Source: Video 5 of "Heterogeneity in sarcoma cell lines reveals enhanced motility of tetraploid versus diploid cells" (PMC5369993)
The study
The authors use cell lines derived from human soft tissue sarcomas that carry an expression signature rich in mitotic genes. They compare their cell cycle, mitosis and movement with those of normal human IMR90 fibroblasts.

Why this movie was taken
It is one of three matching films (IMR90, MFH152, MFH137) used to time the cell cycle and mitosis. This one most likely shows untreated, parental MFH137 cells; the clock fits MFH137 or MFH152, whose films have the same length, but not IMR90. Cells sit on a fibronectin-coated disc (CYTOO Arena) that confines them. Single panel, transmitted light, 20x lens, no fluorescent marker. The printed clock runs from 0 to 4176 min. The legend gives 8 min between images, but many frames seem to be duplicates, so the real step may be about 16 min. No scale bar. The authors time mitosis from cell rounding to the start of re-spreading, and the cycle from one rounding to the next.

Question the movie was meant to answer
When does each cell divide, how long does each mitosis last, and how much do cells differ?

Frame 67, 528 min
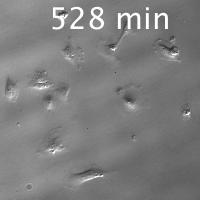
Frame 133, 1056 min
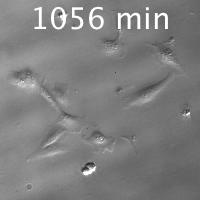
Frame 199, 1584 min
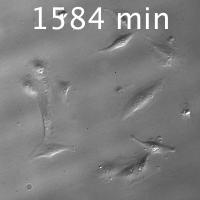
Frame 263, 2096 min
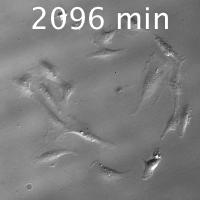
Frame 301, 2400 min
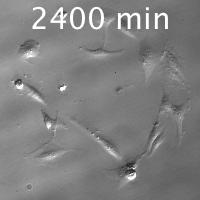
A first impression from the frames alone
A solitary cell pinches into two lobes, then its waist refills and it re-spreads as one broad cell. Seen: the central spindle collapses by about 1136 min, is two-lobed from about 1208 to 1256, then flattens from about 1264 with one outline, which it keeps for many hours (still single at 1784 and 2096 min). It has no neighbour in contact, so crowding does not explain the failure or hide a second daughter. Known: furrow regression gives a binucleate, tetraploid cell. Inference: an untreated cell failed cytokinesis spontaneously, which would be one way such sarcoma cells gain whole genomes. A lengthwise ridge near 1400 min leaves two tightly apposed daughters possible.

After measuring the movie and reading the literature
A dividing sarcoma cell pinches, then un-pinches
In a film of untreated human sarcoma cells, one isolated cell pinches almost in two, un-pinches within about an hour and then looks like one cell for roughly 26 hours, most simply explained by a failed division, though its nuclei and DNA cannot be seen.

First, what is missing: this film has no nuclear, DNA or membrane marker, so two nuclei and a doubled genome are untested, and the event is one cell in one film.

The first reader's observation holds. An isolated MFH137 cell rounds up by 1152 min, becomes a blebbing two-lobed body at 1208-1256 min and is narrowest at 1232-1240. Instead of closing, the waist refills: 12 px against 17-19 px lobes, then 15 at 1248, 17 at 1256, and no dip by 1264. By about 1300 min there is one rounded lamella. Frames are all different, so this is 8-minute sampling and not a stutter. By eye, another division in the film shows the same two-lobed stage but its daughters walk apart; the waist measurement was not run on it.

Is it one cell afterwards? Two controls speak for caution. In MFH152, an isolated cell divides, seems to re-merge for about three hours, then is seen as two. In MFH137, another cell goes two-lobed, becomes compact, and is later two bodies. A few hours of a single outline therefore prove nothing. The focal cell keeps one outline for about 12 hours in isolation and about 26 hours in all, less securely once it flattens beside neighbours. Ridges near 1400 min fade without a split. Failed cytokinesis is the best account, about 75% likely; two tightly apposed daughters remain the main rival. The cause of failure is untested.

The sequel is suggestive only. About 40 hours after the first rounding, a mass on the same track rounds up with an area of 208-273 px, against 111 px the first time and medians of 73-128 px in seven other rounded cells. That is more than doubling should give, single control frames also reach 153-208 px while rounding or dividing, and a small bright cell had sat on it and then ceased to be separately visible. The size cannot be credited to the failed division.

The paper uses these films for cycle and mitosis lengths and counts 2n, 4n and intermediate cells by other means. It names cytokinesis failure as a general route to tetraploidy, but no passage found reports it in untreated cells here. The phenomenon is well known: untreated bronchial and mesothelial cells become binucleate at about 1% and 7%, and binucleate cells divide again. What is left is one likely example in a line whose 4n cells lack a shown origin. No rate could be obtained, and IMR90 was too sparsely viewed to serve as a negative control. An H2B-labelled repeat would settle it.

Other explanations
(1) Two daughters tightly apposed and looking like one, about 0.15. For: the MFH152 cell (x 132, y 69, frames 93-150) looks like one broad cell for about 3 h and is then two; the MFH137 division at 1008-1184 min behaves similarly; lengthwise ridges. Against: the focal outline stays single about 12 h in isolation and about 26.5 h overall while moving and reshaping.
(2) Complete division, then fusion of sisters, about 0.05. The connection at 1232 is thin but the lobes never part; 8 min and this resolution cannot exclude it.
(3) Slippage or blebbing without anaphase, about 0.04. Against: symmetric lobes and a central waist. Chromosomes are not seen, so not excluded.
(4) Optical or compression artefact, about 0.01. Against: many consecutive, non-identical frames and normal neighbours.

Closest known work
Nearest opened: PMC5355243 (matching passages): live imaging of human bronchial and mesothelial cells; cytoplasmic bridges regress to give binucleate cells, in untreated cells too (0.92% HBEC, 7.19% MeT5A), which later divide bipolarly or multipolarly. Same kind of event and fate, with many more cells. Left as new: only that one such event is visible in an untreated culture of this sarcoma line.
PMC5369993 (source, opened): same lines and film; counts 4n cells, shows no live origin in what was read.
Search result openings only: PMC6721694 (heat-stressed cancer cells: slippage, failed cytokinesis, fusion, multipolar divisions); PMC3343085 (telomere dysfunction, cytokinesis failure); PMC7281535 (tetraploidization by cell fusion in a myogenic sarcoma model, a rival route); PMC13147676 (spontaneous genome doubling in mouse fibroblasts).

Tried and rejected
Duplicate frames: rejected. Automatic tracking of the flat cell and the second mitosis locked onto a speck or another cell and was discarded; areas redone in a check, where several focal frames (447-450, 452-455) merged with a neighbour and were excluded. Rate of failed divisions: not obtained, detections are mostly granular interphase cells and two scripts crashed. Second-mitosis size as proof of doubling: rejected, since it is too large for doubling alone and another cell overlies and disappears into the mass. Daughters of the second mitosis: not countable in the crowd.

